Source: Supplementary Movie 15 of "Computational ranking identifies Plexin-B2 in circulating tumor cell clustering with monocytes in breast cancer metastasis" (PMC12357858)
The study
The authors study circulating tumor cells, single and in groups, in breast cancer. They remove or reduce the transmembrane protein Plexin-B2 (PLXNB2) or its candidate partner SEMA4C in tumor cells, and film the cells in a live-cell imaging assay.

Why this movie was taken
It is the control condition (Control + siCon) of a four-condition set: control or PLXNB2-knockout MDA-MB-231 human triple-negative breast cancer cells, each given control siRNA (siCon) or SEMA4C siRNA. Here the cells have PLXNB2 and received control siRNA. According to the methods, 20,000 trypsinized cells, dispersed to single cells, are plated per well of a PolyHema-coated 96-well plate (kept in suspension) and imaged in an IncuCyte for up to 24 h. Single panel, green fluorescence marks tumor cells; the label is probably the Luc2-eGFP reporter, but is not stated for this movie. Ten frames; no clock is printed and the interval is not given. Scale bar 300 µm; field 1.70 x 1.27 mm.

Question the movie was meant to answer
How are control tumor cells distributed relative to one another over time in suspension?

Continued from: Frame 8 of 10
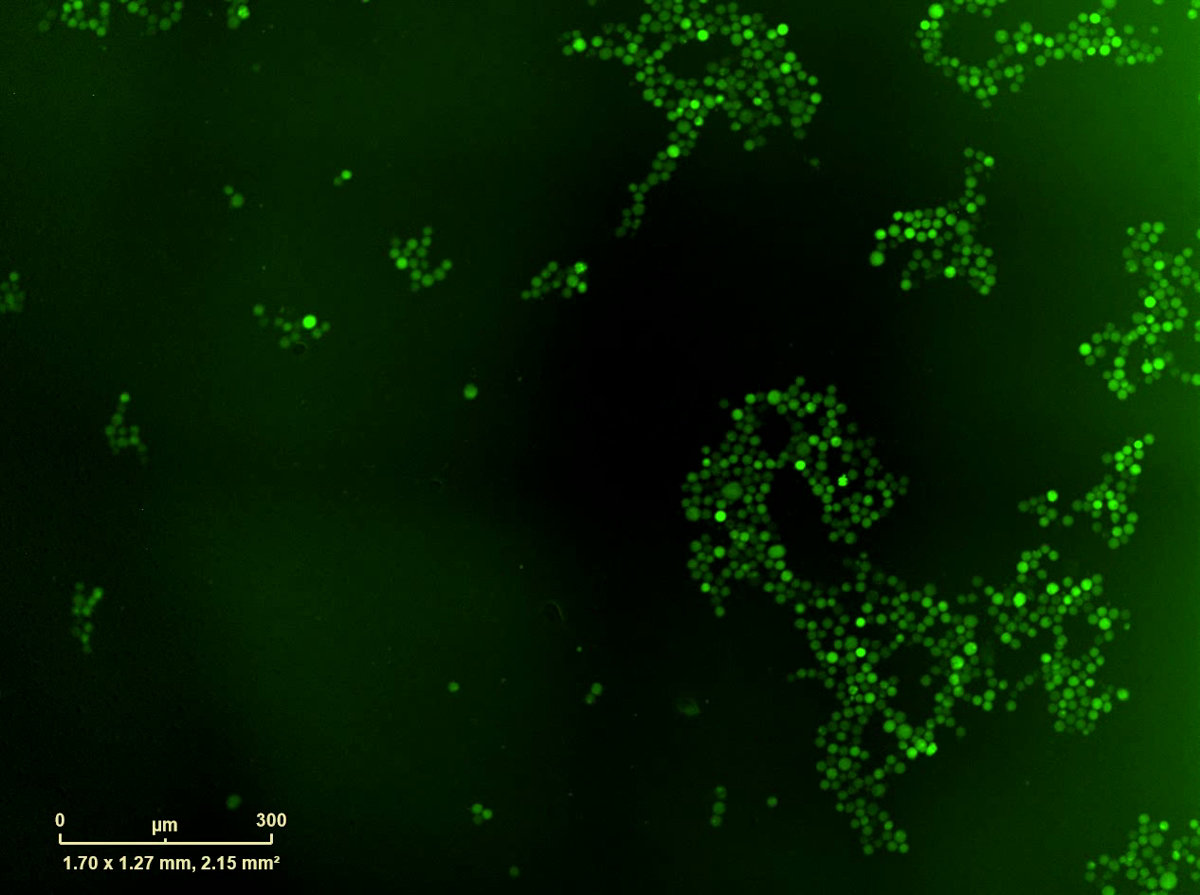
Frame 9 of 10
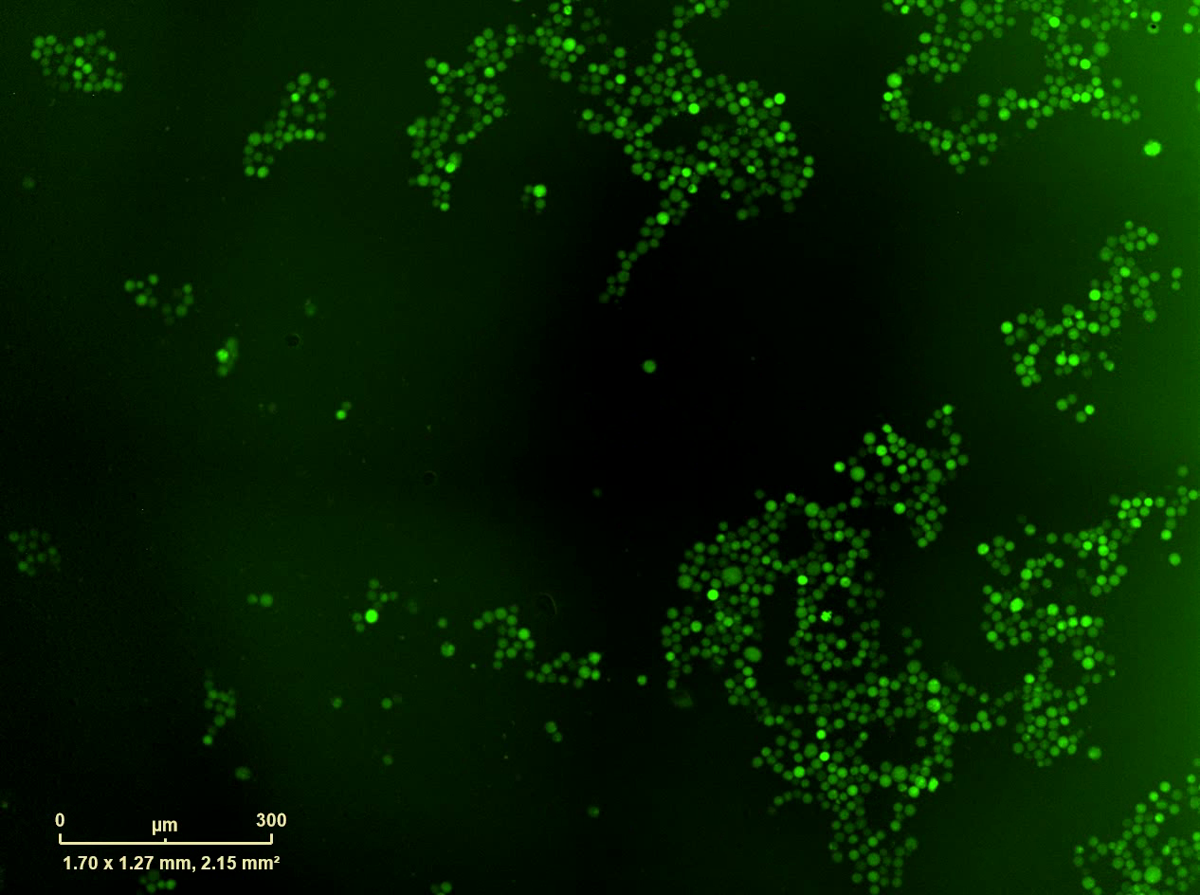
The tumor cells both closed a ring and nearly lost a side lobe, so their contacts are still being made and broken. The C-shaped sheet's inner arm swung up to about 200 µm, against roughly 120 µm for its outer side, and docked on the lower-right network, enclosing an elongated hole. The group freed in the last interval travelled about 340 µm, largely intact, and was recaptured at the sheet's top through a narrow contact.

Meanwhile the network's part beside the sheet moved about 165 µm and the part facing the outer lobe only about 50-65 µm. The outer lobe pivoted: its near corner hardly shifted while its far end swung by up to about 90 µm. Their upper contact, several cells wide, opened, yet a slender lower bridge held. The lobe itself gained cells, because the separate group on its outer side came up against it. This qualifies my earlier idea that contact number sets strength: where the pull falls, and whether a link can hinge, probably matter too.

A stronger shared flow probably drove this, since small sparse-side clusters moved roughly 370-550 µm the same way and two came together. Cells entering from outside the field enlarged the top raft. Round outlines still argue against compaction.

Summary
These MDA-MB-231 cells, denied a surface to grip, associate through cell-cell contacts after being brought together by movement that is probably passive. No clock or interval is given, so times are frame numbers; frame 10 repeats frame 9, leaving nine time points. In frame 1 roughly half of the cells are separate spheres, with the rest in pairs and small loose patches. By frames 2-3 many have joined rafts and branching chains. Cells with no neighbour within 20 µm fall from about 40% in frame 1 to about 9% by frame 5, then stay there. From frame 4 growth is mainly raft-to-raft: a large raft turns while its marker cells keep their spacing, docks on a central group by frame 5, captures another group by frame 6 and links to the lower-right network in frame 7. Cohesion is incomplete: a narrow chain parts in frame 8, and its freed group is recaptured in frame 9 as the sheet closes a ring while a side lobe nearly detaches. Contacts therefore hold neighbours, bend and sometimes fail. Cells stay round, spacing within rafts stays near one cell diameter (about 15 µm) and holes persist through frame 9, so the end state is a porous, mostly single-layered network rather than compact spheroids.

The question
Control cells go from a scatter of singles and small groups to a few large, connected assemblies separated by empty space, with small clusters and occasional singles remaining. The movie answers this descriptive question clearly: compare frames 1 and 3 for gathering, 5 and 7 for docking, and 7 and 9 for continued joining and breakage. The field itself shifts by about 65 µm between frames 6 and 7, which must be subtracted from movements there. The pace in hours is unknown, and cells crossing the field's edge prevent a strict count. It only partly answers whether adhesion causes the clustering. Coherent turning supports cohesion, but flow or an uneven floor probably supplies the encounters.

This movie alone cannot show that Plexin-B2 or SEMA4C is needed. In the matched movies, the SEMA4C-siRNA cells also move and gather, but into groups of only about 17 cells or fewer, and both knockout wells keep groups below about 10. Most knockout cells also hold their positions from frame to frame, so fewer encounters, and not only weaker adhesion, could explain their dispersal. Those wells also started with about 40-70% of this well's cell density. Equal densities and replicate wells with imposed mixing would separate these causes.

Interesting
First, rafts dock without visible mixing: one bright cell stays about 35-40 µm from the same large cell in frames 5, 7 and 9. Clusters might thus preserve their original neighbours. I am fairly confident of the pattern, less so of its generality. Mixing two differently coloured populations and tracking them would test it.

Second, rafts never visibly compact. Contacts may be too weak, or cortical tension may keep cells round. In other work, adding E- or P-cadherin to this line increased its aggregation (PMC2656544). Absence of strong compaction is fairly certain in this flat view; the cause is a guess. Confocal imaging of membranes and myosin, longer filming, and E-cadherin expression or altered contractility would help.

Third, a very bright, lobed cell stays within the sheet in frames 5, 7 and 9. If it is dying, clusters may retain damaged members; it could instead be an unresolved doublet or small clump. Retention is likely, death uncertain. Annexin V and a membrane-impermeant dye, with tracking, would distinguish these.

